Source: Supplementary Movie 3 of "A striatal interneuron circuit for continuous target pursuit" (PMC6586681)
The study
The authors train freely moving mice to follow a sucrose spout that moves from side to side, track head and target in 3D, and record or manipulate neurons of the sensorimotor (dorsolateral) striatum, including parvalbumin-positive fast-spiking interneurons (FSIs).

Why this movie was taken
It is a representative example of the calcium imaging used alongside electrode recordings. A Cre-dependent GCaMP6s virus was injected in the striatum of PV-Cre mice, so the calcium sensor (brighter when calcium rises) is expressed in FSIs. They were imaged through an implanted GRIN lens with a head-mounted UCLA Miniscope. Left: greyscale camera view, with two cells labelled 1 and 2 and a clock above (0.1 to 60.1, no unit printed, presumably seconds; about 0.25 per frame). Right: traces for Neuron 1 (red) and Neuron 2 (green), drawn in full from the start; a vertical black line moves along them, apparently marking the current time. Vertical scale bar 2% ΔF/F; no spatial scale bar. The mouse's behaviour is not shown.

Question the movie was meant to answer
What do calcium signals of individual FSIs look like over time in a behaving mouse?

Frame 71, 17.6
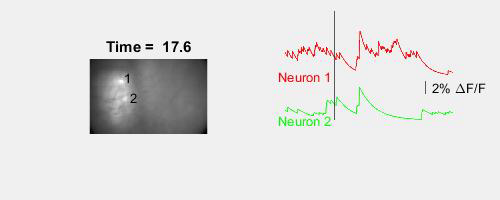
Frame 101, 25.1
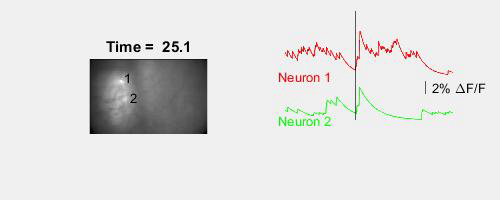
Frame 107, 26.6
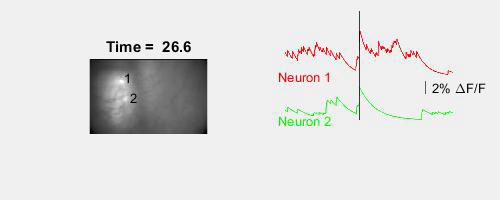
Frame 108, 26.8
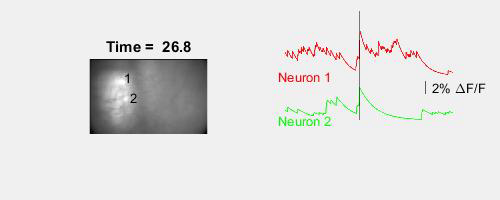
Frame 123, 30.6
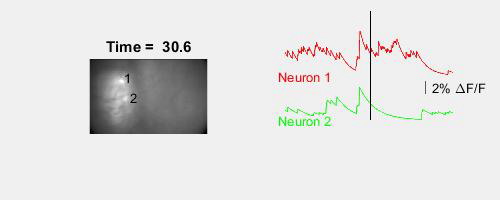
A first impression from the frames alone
The largest burst may start locally in FSIs about a second before the whole field brightens. In the first stage (25.1 to about 26.3) Neuron 1's cell body gains about 8% and its glow about 4%, while distant tissue does not change. In the second stage (26.6 to 26.8) distant tissue jumps about 17% and the cell bodies gain less. A weaker possible repeat comes near 58.3 to 58.6, when Neuron 1's trace steps shortly before the field brightens by 59.1. FSIs are known to respond readily to cortical drive, so early FSI recruitment before a wider network event, or before a movement that disturbs the image, is plausible but inferred. Two cases are few, the cursor hides exact onsets, and the second could be simultaneous.

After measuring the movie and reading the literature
Stray light, not network activity, follows local glow
In one event a patch of labelled interneurons brightened about a second before the whole picture did, but the whole-picture jump is most likely an extra light that came on five times and went off five times in the minute, so this order does not show interneurons leading a wider brain event.

What cannot be tested comes first: this movie has no behaviour, no light control and no second colour, so neither the cause of the field brightening nor a link to movement can be established.

The first reader saw the largest burst begin in labelled interneurons and then spread over the field. That order is real in one of the two events proposed. From frame 102 to 104 both cells and their glow rise about 5-6% while distant tissue barely moves. The change covers the whole labelled patch rather than two somata and exceeds anything in a quiet stretch (5.6 against at most 3.0). About one second later the far field jumps 27%. The second event fails: the patch is flat before frame 236.

The far-field jump does not behave like tissue activity. The right-edge/mid brightness ratio sits near two levels, with 5 of 241 frames between, switching on five times and off five times. Three of five offs finish within a quarter of a second, faster than GCaMP6s decays. In four of four switches fitted, it adds 11-14 grey levels with little gain and an excess at the right edge, whereas an activity-type rise scales with brightness. Added light or changed illumination is the best reading; its source is inferred, not seen.

Several measurements weaken a simple version. Switch maps are similar, not identical (r 0.60-0.94 over ten transitions), a three-level fit beats two, and frames 1-3 are intermediate. The patch also gains more at 108 than the light predicts (29 against 21 +/- 4), so the local burst probably continues underneath.

Does local activity lead the light? One of five switch-ons follows a clean local rise. Changes in the two signals are uncorrelated at all lags within 1.5 s. Against this, a circular-shift test on four switch-ons gives p = 0.06 in favour of a preceding rise, and a loose count finds rises before three of four; but one of those is produced by the light dropping and another occurred with the light already on. A link through posture therefore stays possible, at about 5-7%.

The paper's other two movies contain no fluorescence. Fig. 4h prints apparently the same traces with the shared peak as ordinary activity; the text passages and full supplement read do not mention the light. Background contamination in one-photon striatal imaging is already known (PMC5871355). What remains is one local, plausibly calcium, event in one animal, overlapped by an optical switch: a caution for this movie, not new biology.

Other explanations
1. FSIs lead a wider network event (reader). For: one 1 s lead. Against: the event is a near two-level additive light; frame-to-frame A and B are uncorrelated at lags -6 to +6 (|r| 0.07 or less); before 236 A is flat (-0.06), before 67 it falls (-1.18). Probability 0.03.
2. FSI activity precedes a movement that lets light in. For: mean A change before 4 testable switch-ons (66, 105, 200, 234 as last pre-frames) is positive, circular-shift p = 0.06. A looser count, any local rise starting 2-6 frames earlier, gives 3 of 4 against a chance rate of 26% per frame (by my arithmetic about p = 0.05), but the one before 67 is produced by the light dropping at 66 and the one before 202 occurred with the light already on; removing only the first gives 2 of 4 (about p = 0.27). Needs head tracking, not available. About 0.07.
3. Focus or lateral motion. Against: shifts about 0.1 px or less, near two levels; axial shift not measured. 0.03.
4. Display autoscaling or gain. Against: additive offset with right-edge structure. 0.02; a change of scope LED or cable state remains a variant of B.
5. Stage 1 is haemodynamic or optical rather than calcium. Confinement to the patch fits GCaMP; no reference channel. 0.15.

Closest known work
Nearest, opened: PMC5871355 (CNMF-E; passages). Same: one-photon microendoscopy including dorsal striatum has large background fluctuations, local and field-wide, and badly estimated background makes nearby cells look falsely correlated. Differs: the passages describe no near two-level added light. Opened: PMC9205633 (Minian; passages), removes vignetting and scattered-light background; no switching light in those passages. Not opened, abstract or opening only: PMC3827583 (coupled striatal FSIs in slices), PMC5584985 (FSIs and habit), PMC11057506 (striatal microendoscopy, sparse labelling to limit spillover). What is left as new: only the description of this light switch in this movie, a technical point; no new biology.

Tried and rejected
First ROIs were misplaced vertically, redone. Lateral image shift as cause: rejected. General lead by lagged correlation: none; raw left and far changes correlate 0.92 at zero lag only. Neuron 2/surround ratio as a cell-specific measure: drops whenever the field brightens (1.31 to 1.25), so not usable, and cell-level versus patch-level onset is untested. Centroid digitising of the printed traces was noisy; pixel extents used. Leakage of the light into the CNMF traces: unresolved; the step at 108 is large in both cells, the comparable switch at 236 gives only a small one. My first draft said the light went off six times; the count is five.

